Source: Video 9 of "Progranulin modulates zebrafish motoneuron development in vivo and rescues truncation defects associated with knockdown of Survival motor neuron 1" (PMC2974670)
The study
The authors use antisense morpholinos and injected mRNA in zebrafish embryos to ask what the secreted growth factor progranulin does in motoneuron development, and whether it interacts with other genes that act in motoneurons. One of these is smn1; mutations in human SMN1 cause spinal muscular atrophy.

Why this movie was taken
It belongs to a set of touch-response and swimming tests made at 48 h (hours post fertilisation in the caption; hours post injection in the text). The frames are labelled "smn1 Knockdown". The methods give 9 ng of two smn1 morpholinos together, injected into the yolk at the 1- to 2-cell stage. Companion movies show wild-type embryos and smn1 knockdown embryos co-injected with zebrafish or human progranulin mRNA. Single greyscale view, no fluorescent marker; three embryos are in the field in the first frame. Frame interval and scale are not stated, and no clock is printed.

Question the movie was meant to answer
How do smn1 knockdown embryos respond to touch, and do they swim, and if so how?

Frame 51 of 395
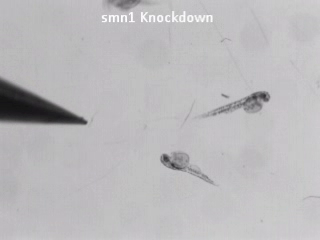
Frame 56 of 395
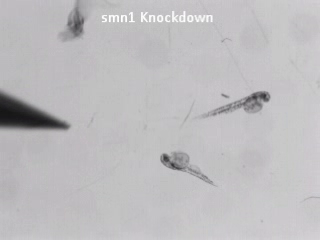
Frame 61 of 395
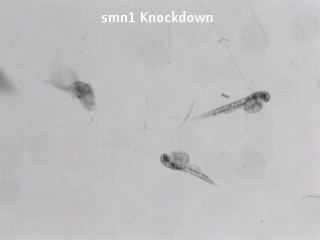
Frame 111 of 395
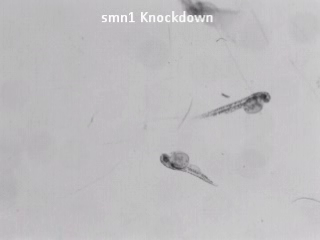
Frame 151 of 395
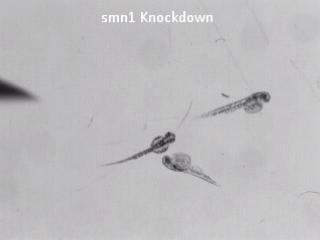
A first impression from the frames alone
The circling keeps about the same turn radius while the swim slows. The first embryo passes through similar headings on successive laps (heading away from the upper edge near 57, 91 and 124; crossing the open water near 68, 102 and 136), always turning the same way. Rough distances from the sheets suggest it covers clearly less ground per frame on the last lap (124-136) than on the lap before (91-102). Its heading also changes more slowly, so the turn radius stays near or a little under one body length. If so, curvature is set per distance travelled and not per unit time. That fits a steady trim of the body or a constant left-right ratio of muscle force better than separate steering turns or intermittent wall contacts. A fixed bend is not obvious at rest, so the asymmetry may exist only during active beating. The radius is estimated from a few frames, and part of each lap lies outside the field.

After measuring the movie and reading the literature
Fish embryo circles, but radius is not fixed
One touched zebrafish embryo with smn1 knocked down swam nearly three loops, always turning the same way, but its path widened and tightened about twofold, so the idea that its turn radius stays constant while it slows does not hold for the whole swim.

What cannot be tested comes first. No tail-beat, tilt or left-right axon measurement is possible in this file, and none of the five companion movies I opened showed a multi-lap bout. The cause of the circling is therefore untested, and everything below concerns one bout of one embryo.

The first embryo in the smn1 knockdown movie answers touch with a long swim. I tracked its body in every distinct image (each is stored twice) from frame 40 to 136, losing it above the field at 78-84. The circling is real. All 29 local fits turn the same way, anticlockwise on screen, and heading accumulates about 1030 degrees, nearly three turns. The last pass is slower: 20 px per image at 124-136 against 33 at 91-102.

The central claim, constant radius, fails for the whole bout. Circles fitted to the path, which need no timing, give 56 px at frames 54-70, 110 at 88-104, 57 at 104-112 and 70 at 122-136. Body length is near 80 px. On the passes the first reader compared, heading changed at the same rate (16.9±0.7 and 16.0±0.7 degrees per image) while radius fell from 113 to 72 px. Turn rate is not fixed either: 26.7 in the first lap, about 31 near 104-111.

Some measurements lean the other way. Three of the four arcs have similar radii; frames 106-136 fit a single 79 px circle while the fish slows, although clipped frames are included; and over all windows radius does not correlate clearly with speed (Spearman 0.25, p 0.20). The rejection rests on the wide arc, whose range under 3 px jitter, 104-116 px, lies outside the others. A steady trim or constant force ratio is therefore unlikely as a complete account (inference).

The best description is a one-sided bias of variable strength. Tightening near 104-112 follows passage over a resting embryo, so contact may contribute, but the first lap turned as tightly in open water.

Nothing ties it to smn1. The other two of three embryos here make only short moves. A zfPGRN-A-rescued embryo turned one way in both of its swims, and one wild-type swim curves through about a right angle or more before leaving the field (by eye).

The paper reports weak avoidance swimming and no circling in the passages read; Figures 7 and 8 show axons only, and Table S1 was unavailable. Circular swimming is known in manganese-treated larvae and circler mutants. The constant-radius finding should be dropped.

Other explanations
1. Curvature fixed per distance by steady trim or constant force ratio (the reader's idea): about 0.07. For: 3 of 4 arcs similar (55-72 px); 106-136 fits one 79 px circle while slowing; R not clearly correlated with speed. Against: the fourth arc is about twofold wider; turn rate is the same at a 1.65-fold speed difference on the passes compared; local R within 106-136 runs 47-97 px.
2. Fixed turn rate, radius proportional to speed: about 0.06. For: the matched passes agree (16.9 vs 16.0 deg/image). Against: 26.7 in lap 1 and about 31 deg/image at 104-111.
3. Contact with wall or neighbours as sole cause: about 0.05. For: tightening at 104-112 follows passage over a resting embryo; the bout ends beside a neighbour. Against: an equally tight turn in open water at 58-66; no wall visible. Contact depth cannot be tested. Contact may still have modulated part of the turn.
4. Artefact of timing or tracking: about 0.02. Duplicates are regular; the extra change at 91/92 moves the centroid by under 0.1 px.
5. Cause specific to smn1 knockdown (separate question): cannot tell. The other 2 of 3 embryos here make only short moves; one-way turning also occurs in a rescued embryo and partly in wild type.

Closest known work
PMC4213728 (opened by keyword), nearest: manganese-treated zebrafish larvae swim in circles spontaneously and after a tap, with sideways floating, curved spines, impaired neuromast mechanotransduction and long motor bursts; it cites the zebrafish circler mutants. Same: circular swims after a stimulus. Differs: chemical treatment, cause tested; no radius-against-speed result in the passages returned. Left as new: only that one smn1 knockdown embryo circled in one bout; no new mechanism.
PMC13642170 (opened by keyword): tracking of 2-day touch responses at 30 Hz; duration, distance and velocity, no turning measure in the passages returned.
PMC8385639 (title and abstract opening only): SMN in zebrafish motor axons, not swimming.
PMC4904276 (title and abstract only): direction of the initial touch turn, not sustained circling.

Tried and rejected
Brightness-core versus whole-body centroid: same result. Duplicate or dropped images as cause: rejected. Log-log fit and Spearman tests: undecided, and they do not by themselves reject constant radius; the rejection rests on the wide arc at 88-104. Tracking the wild-type swim failed because needle and neighbour merged with the fish, so wild type is described by eye only. Circle fits to the rescued embryo (16-25 px, rms 6-7) are poor and include near-pivots, so are not used as radii. Whether contact caused the wide-to-tight change near 104 is unresolved.

